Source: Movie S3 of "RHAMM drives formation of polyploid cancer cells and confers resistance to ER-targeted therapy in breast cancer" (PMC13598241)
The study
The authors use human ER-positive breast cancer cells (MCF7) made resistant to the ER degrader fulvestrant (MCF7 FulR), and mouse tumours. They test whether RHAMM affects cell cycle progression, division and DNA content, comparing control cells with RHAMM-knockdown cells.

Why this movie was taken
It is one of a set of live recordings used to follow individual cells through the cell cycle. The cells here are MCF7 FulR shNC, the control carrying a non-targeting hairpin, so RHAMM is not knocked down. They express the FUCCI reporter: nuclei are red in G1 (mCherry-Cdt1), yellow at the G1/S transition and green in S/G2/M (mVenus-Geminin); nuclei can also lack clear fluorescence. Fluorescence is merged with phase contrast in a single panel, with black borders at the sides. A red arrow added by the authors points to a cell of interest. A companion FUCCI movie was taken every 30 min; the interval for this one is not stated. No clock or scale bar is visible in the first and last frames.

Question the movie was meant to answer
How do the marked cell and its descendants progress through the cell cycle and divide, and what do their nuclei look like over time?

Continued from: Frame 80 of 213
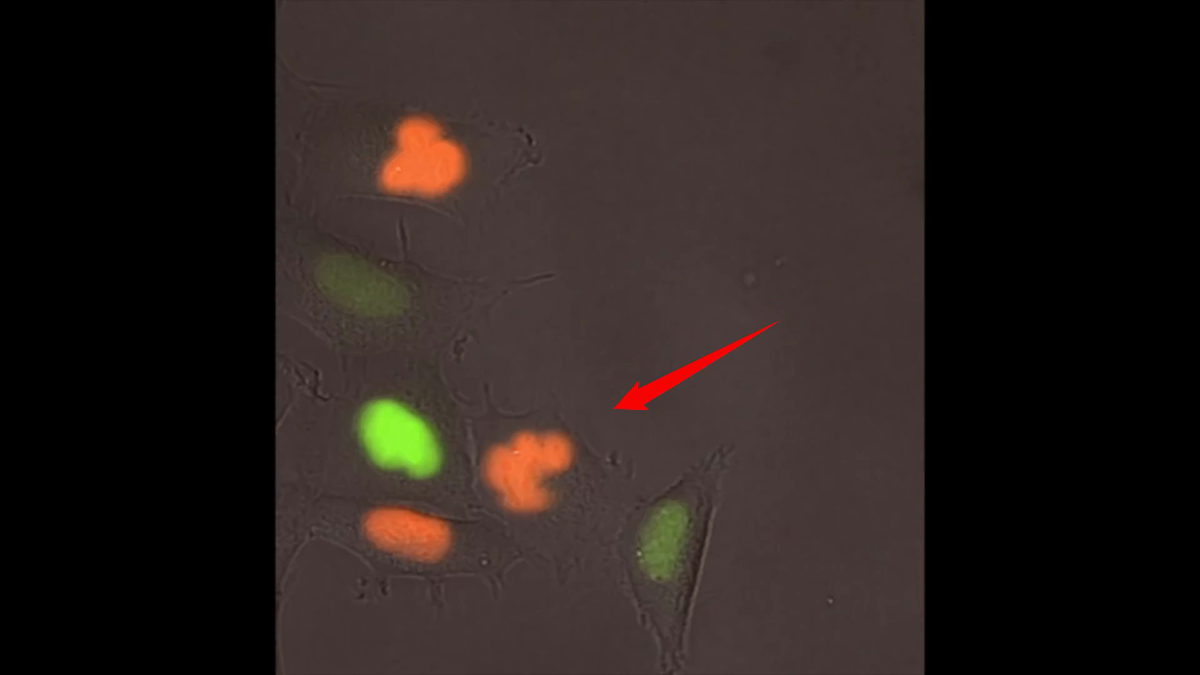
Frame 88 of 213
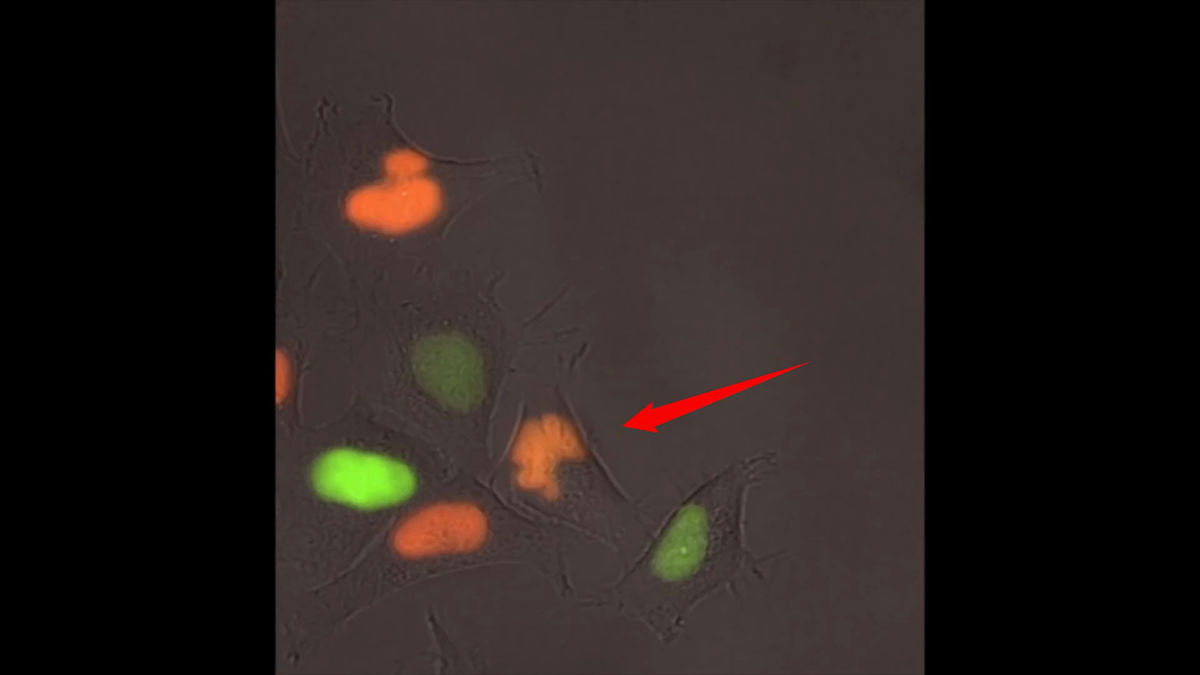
The marked daughter probably begins G1/S. Its Cdt1 dims slightly, then the nuclear signal becomes mixed over the second of two recorded steps, as expected if APC/C activity falls and Geminin starts to accumulate while Cdt1 is degraded. A change in nuclear thickness could dim Cdt1 but would not readily shift the reporter balance. The nucleus is still C-shaped around granular cytoplasm and becomes more deeply furrowed as the cell narrows between its neighbours, so strong deformation has apparently not blocked the approach to S phase.

The bright S/G2 neighbour loses its notch and regains a smooth oval nucleus, showing that indentation can also reverse after G1. In the upper G1 cell, by contrast, three lobes resolve into a large body and a small lobe joined by a narrow neck; this could be a nuclear bud, but separation is not evident. The cell below the marked one dims in Cdt1 without clear Geminin, so its S-phase entry is unproven.

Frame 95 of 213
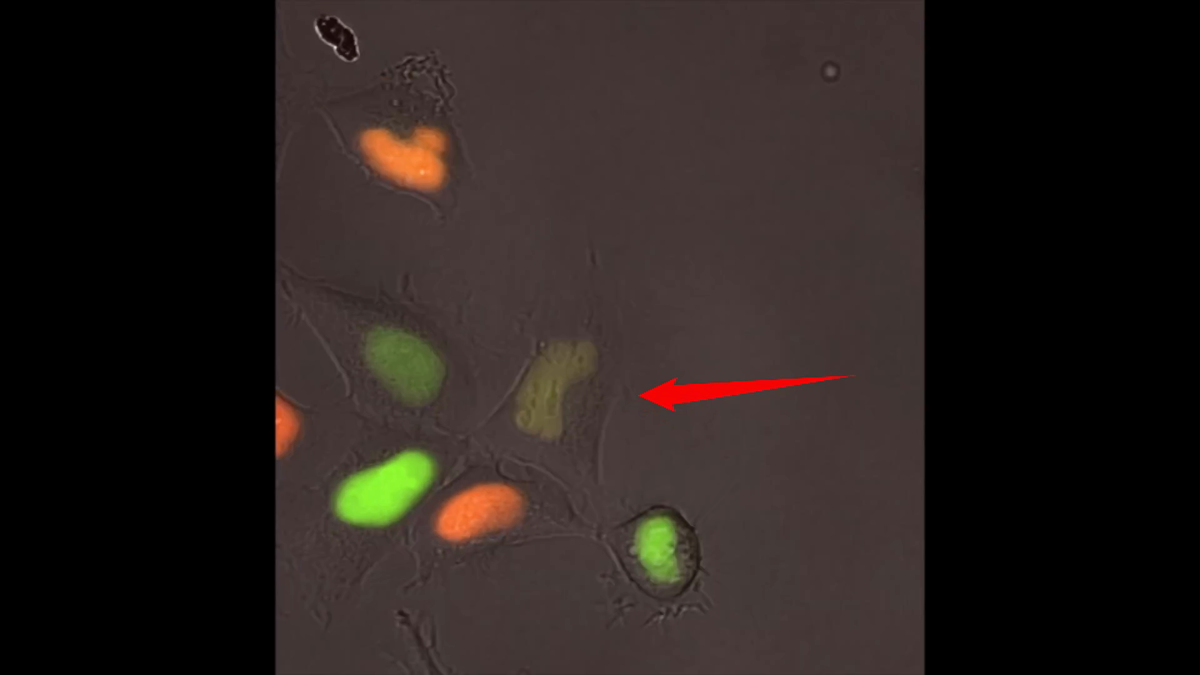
The marked daughter completes most of the G1/S switch. Over two recorded steps its Cdt1 falls sharply while Geminin becomes a larger share of the now weak, mixed signal. Cdt1 degradation is therefore outpacing Geminin accumulation, which supports S-phase entry. As the cell re-spreads, its compact C-shaped nucleus opens into a longer bean with lengthwise furrows and visible probable nucleoli. Spreading probably thins the nucleus, adding to the dimming, but the changed reporter balance needs real turnover.

The upper cell's small lobe stays joined and broadens into one arm of a notched nucleus around granular cytoplasm, so it was not a detached bud. Its signal shifts slightly toward mixed, perhaps the start of G1/S.

The Geminin-positive cell at the free edge abruptly rounds up, leaving retraction fibres. Geminin remains nuclear, so envelope breakdown is not evident; contraction soon after S-phase entry is likelier than mitosis, and compaction may explain its brightening. The cell below the marked one regains Cdt1 brightness, so its earlier dimming was probably not S-phase entry.

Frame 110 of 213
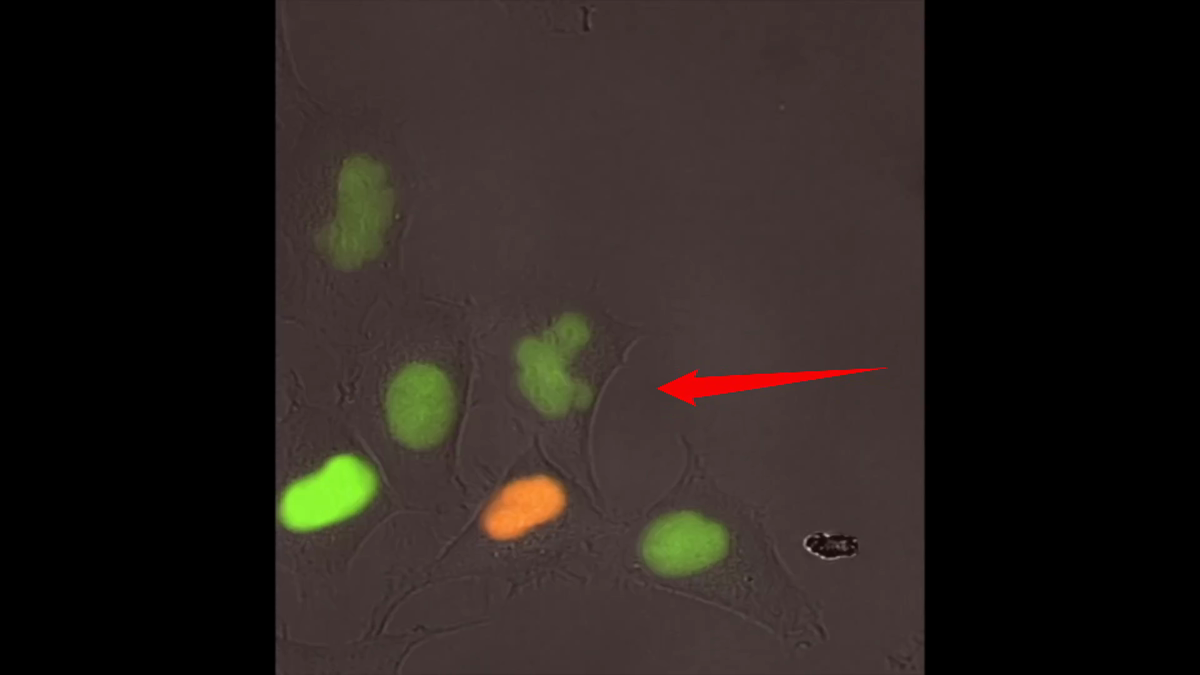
The marked daughter enters S phase: its remaining Cdt1 is lost within one recorded step, and Geminin then builds over the next three, as expected with APC/C off. Its nucleus meanwhile becomes more lobed. The bean sends out two arms around the granular cytoplasm, and these become a rounded upper lobe on a narrow neck and a small lower knob. Both brighten with the main body and appear joined to it, so this is probably one lobulated nucleus rather than micronuclei, although thin connections are hard to resolve.

The upper cell makes the same switch, from Cdt1-rich through a weak mixed signal to Geminin alone, while its three lobes merge into an elongated nucleus as it spreads. Lobing there was therefore reversible across G1/S.

The rounded cell at the free edge flattens again without dividing, its single Geminin-positive nucleus briefly notched and then oval, confirming contraction rather than mitosis. The cell below the marked one shifts slightly toward mixed signal in the last two steps, probably beginning G1/S.

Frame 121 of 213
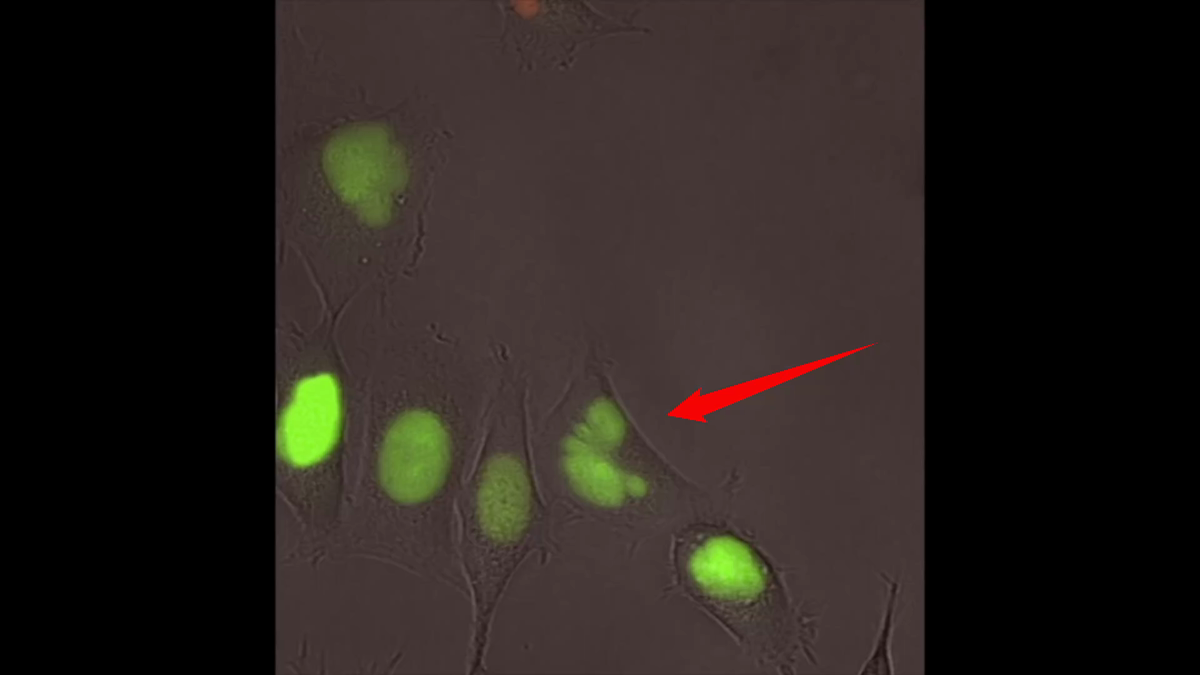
The last Cdt1-rich cell of the group, below the marked one, enters S phase. Its Cdt1 gives way to a mixed signal and then to weak Geminin alone in two quick recorded steps after a slow start. In the common FUCCI design, SCF-Skp2 tags the Cdt1 fragment for destruction once S phase begins, which would explain the sharp loss, while Geminin builds more slowly as APC/C stays off. Its earlier high Cdt1 was therefore a long G1, not arrest.

The marked daughter continues through S/G2 as Geminin brightens. Its upper lobe broadens against the main body, with furrows converging at the cleft, probably under continued cytoskeletal load. The lower knob persists on a very narrow neck, making a nuclear bud more plausible than before. Its matching Geminin shows it retains nuclear protein, but does not prove continuity.

The free-edge cell contracts again and its compact nucleus brightens without envelope breakdown, so mitosis is not evident. The brightest S/G2 neighbour also remains in interphase. A weakly Cdt1-positive cell appears at the edge of view.

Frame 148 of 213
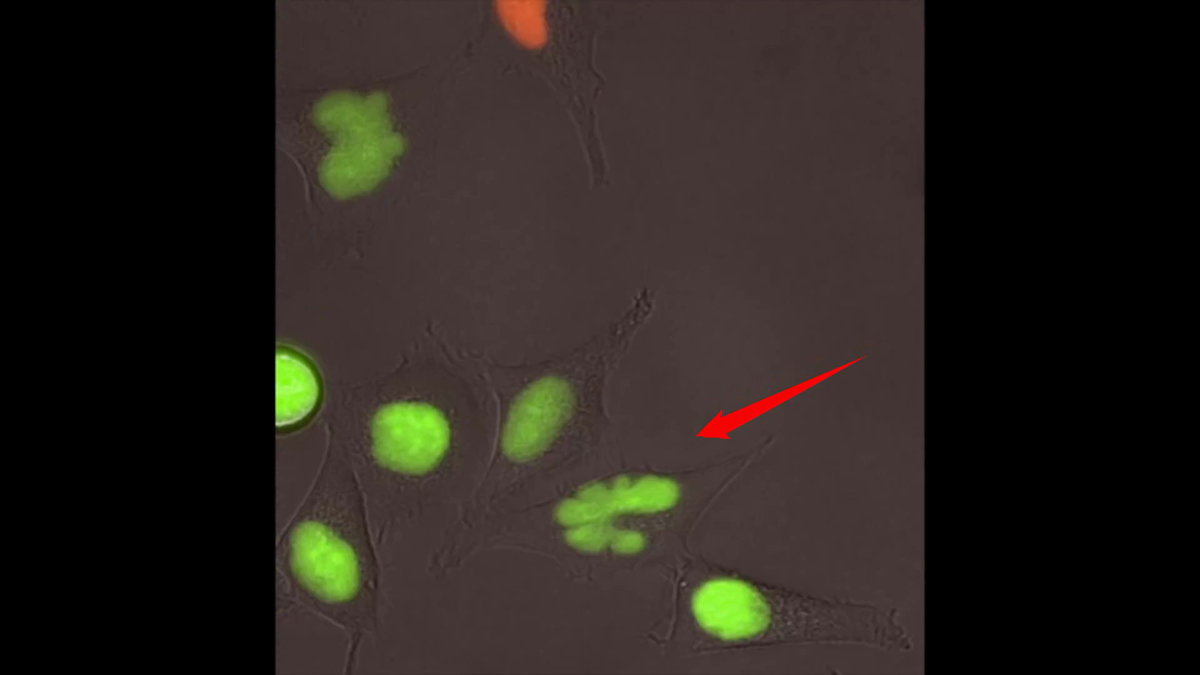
The brightest S/G2 neighbour enters mitosis at the edge of view, so it was not stalled. Its notched nucleus persists for two recorded steps; then Geminin fills a larger, rounded cell body, indicating nuclear envelope breakdown, and the cell becomes a tight sphere with a sharp phase halo. A notched nucleus therefore did not prevent mitotic entry. A pale band across the rounded cell is probably the metaphase plate; the spindle is not resolved. The cell is still undivided at its third rounded time point with Geminin high, whereas the marked cell's first mitosis showed only one before it split, so the spindle checkpoint may be holding APC/C back for longer here.

The marked daughter stays in interphase and continues through S/G2 as Geminin brightens. Its nuclear furrows deepen until many finger-like lobes stand out, then the whole becomes a deep C around granular cytoplasm, probably where centrosome-anchored microtubules or motors pull on a soft envelope. The lower knob merges into one arm of the C, weakening the nuclear-bud reading. The upper S/G2 cell also becomes lobed again, while the middle neighbour's notch rounds out.

The last cell to enter S phase slowly gains Geminin, as does the middle neighbour. The cell at the upper edge accumulates strong Cdt1, advancing through G1.

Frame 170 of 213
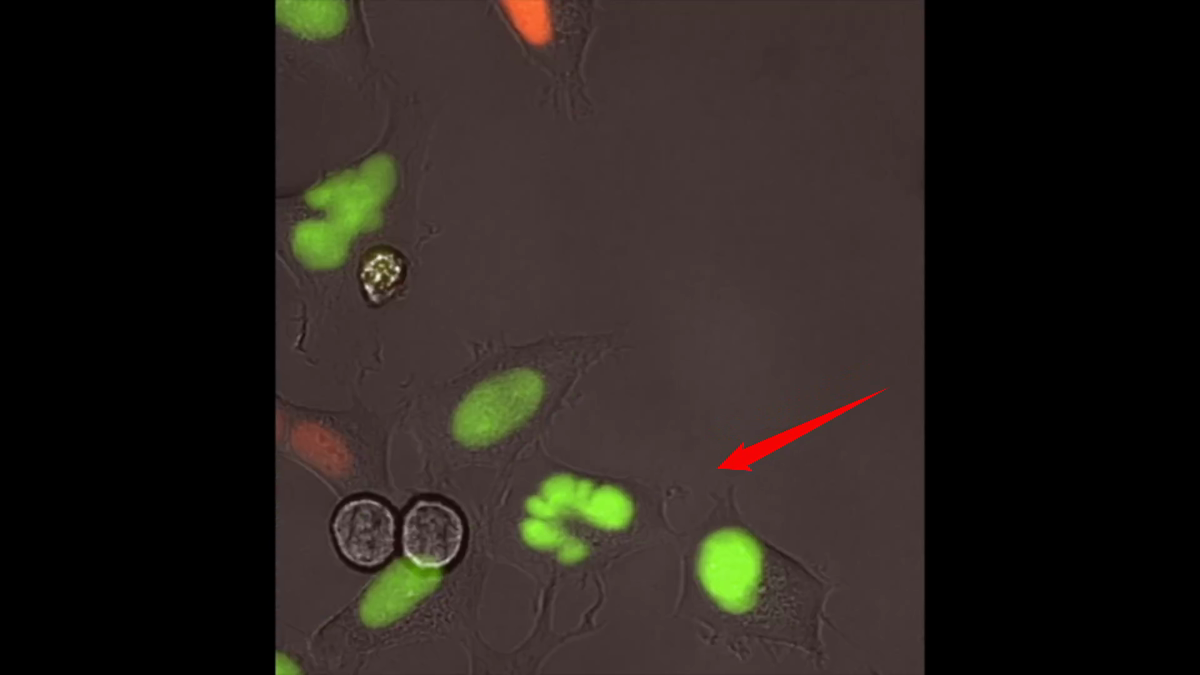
The middle neighbour completes mitosis while the marked daughter remains in S/G2. The neighbour's cell body contracts around a bright, still-bounded Geminin nucleus with some cytoplasmic haze, probably late G2 or prophase. One recorded step later it is a sphere filled with Geminin, so the envelope has broken down, and by the next it is two equal-sized, rounded, Geminin-negative daughters, as expected once APC/C is activated. The Geminin-positive nucleus beneath them belongs to another cell that crawled in.

The earlier mitotic cell at the edge also splits into two rounded cells, across the line of its pale band. They lose Geminin, flatten and show weak Cdt1 within two recorded steps, directly supporting the early-G1 reading of faint Cdt1. Their two nuclei then sit in a row inside what looks like a single tapered outline, so the furrow may have reopened, although crowded sisters could look the same at the edge of view.

The marked daughter's Geminin brightens late in the interval, while its nucleus stays deeply lobulated and closes into a rosette around granular cytoplasm. Sustained pull from centrosome-anchored microtubules remains likely, but some lobes look almost separate, so fragmentation cannot be excluded. The upper cell's lobes merge, then return as it contracts, showing continued reversibility there. A shrunken, refractile body beside it is probably a dead cell or fragment whose death was not seen.

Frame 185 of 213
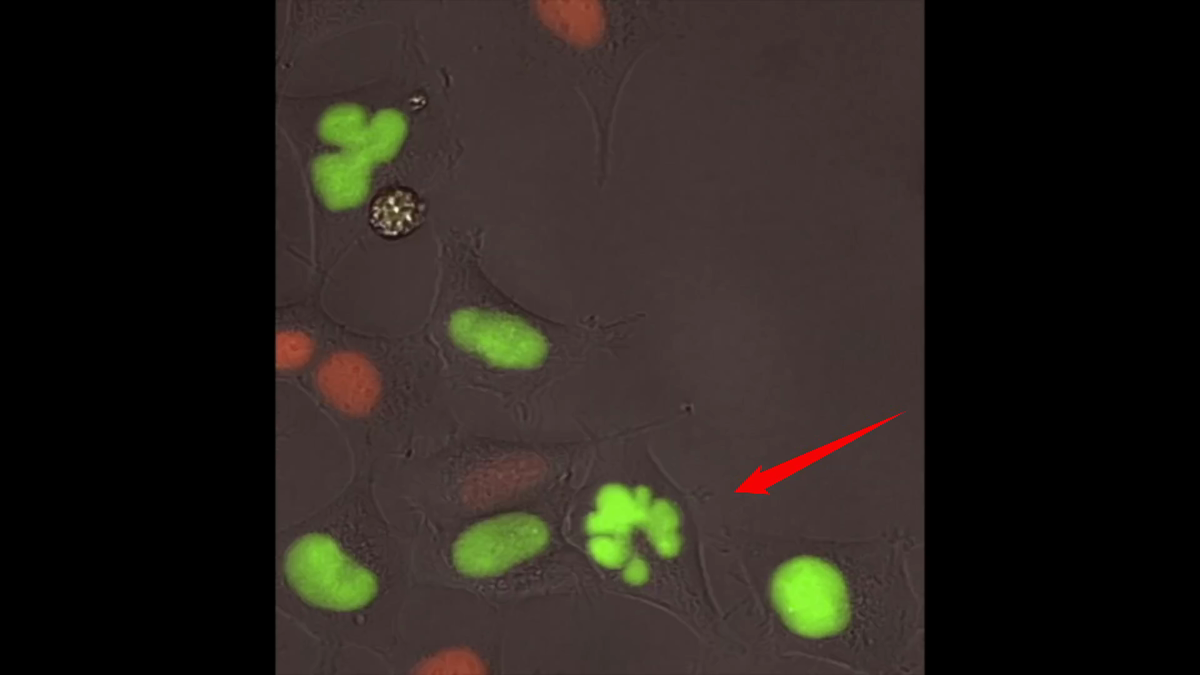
The marked daughter remains in S or G2, with high nuclear Geminin and a spread body, while its nucleus settles into a persistent rosette. The ring tightens and turns around granular cytoplasm, but its lobes do not merge. Sustained inward pull on a soft envelope remains plausible. One small, round lobe now appears almost detached, so fragmentation or a micronucleus is more plausible than before, although a thin neck could be unresolved. With RHAMM intact here, its loss is not required for this shape.

A Geminin-positive cell beyond the upper lobed one divides: it rounds with Geminin throughout its body, then becomes two Geminin-negative daughters, as expected after APC/C activation. The lobed cell itself stays in interphase and becomes three-lobed.

The middle neighbour's daughters flatten within one recorded step; a cell there, probably one of them, slowly gains faint nuclear Cdt1. Cdt1 also strengthens in the earlier edge pair, supporting G1 progress. The upper-edge G1 nucleus dims without clear Geminin, perhaps from spreading or approaching S phase.

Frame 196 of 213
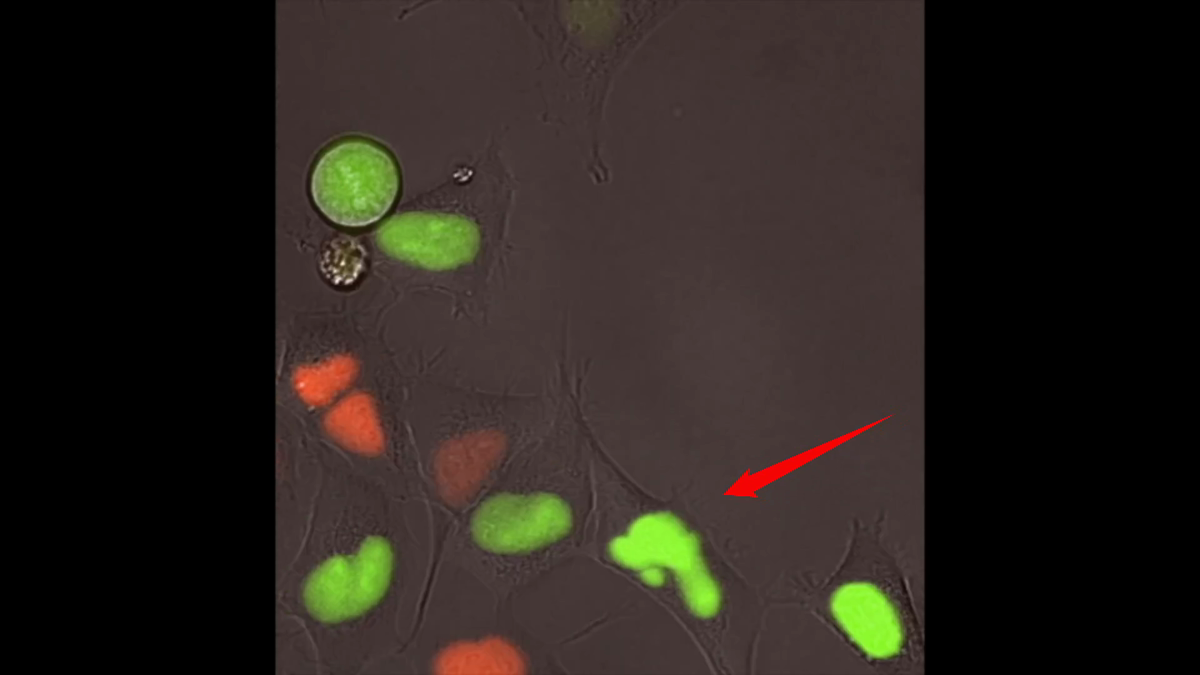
The marked daughter consolidates its lobed nucleus while staying in S or G2, with high Geminin confined to the nucleus. The rosette tightens over two recorded steps, then most lobes merge in the next into one broad body with a long arm and a small knob, probably as the inward pull eases or turns. This favours a folded, largely continuous envelope and weakens the fragmentation reading, although the knob's connection remains unresolved.

The upper three-lobed cell enters mitosis: Geminin fills its swelling body within one recorded step, showing envelope breakdown, and it becomes a sphere by the next. Strong lobing therefore did not block mitotic entry there; spindle and chromosomes are not resolved.

The upper-edge cell loses Cdt1 and becomes weakly mixed, so its earlier dimming was probably the approach to S phase. Cdt1 rises in the earlier edge pair, whose nuclei now press together. They may be crowded sisters or share one cytoplasm after failed cytokinesis; no boundary between them is clear.

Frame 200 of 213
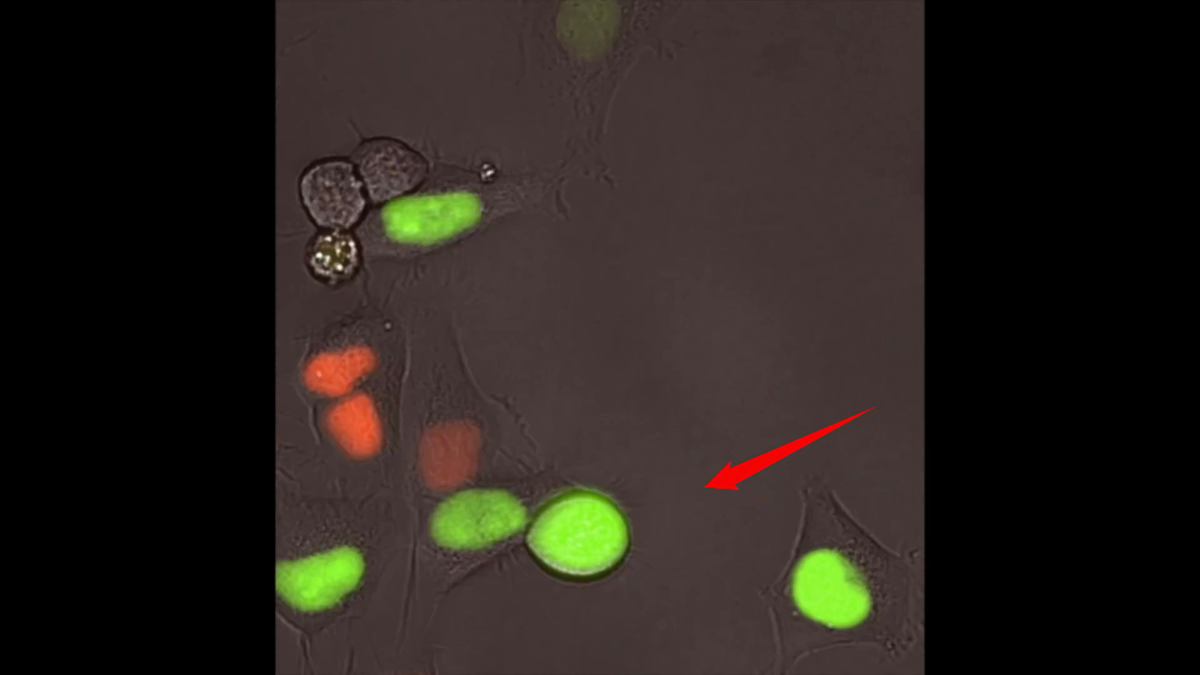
The marked daughter enters mitosis, so its long, strongly lobed S/G2 phase was not an arrest. Within one recorded step, it pulls in its spread body and rounds up, leaving fine retraction fibres and a small point against its neighbour. Geminin now fills the cell body and no lobed nuclear outline remains, showing that the envelope has broken down. Geminin is still high, so APC/C has probably not yet begun destroying it. Spindle and chromosomes are not resolved. No separate Geminin-bright knob persists, but this does not settle whether it was a micronucleus, because its contents could also have dispersed or been hidden by the rounded cell.

The upper cell, three-lobed before mitosis, divides into two rounded daughters of similar size, both without Geminin. With RHAMM intact, strong lobing therefore did not prevent a two-way division there, although equal chromosome segregation is unproven.

The upper-edge cell's weak mixed signal rises slightly, consistent with G1/S. The Cdt1-positive pair stays close together, with shared cytoplasm still unresolved.

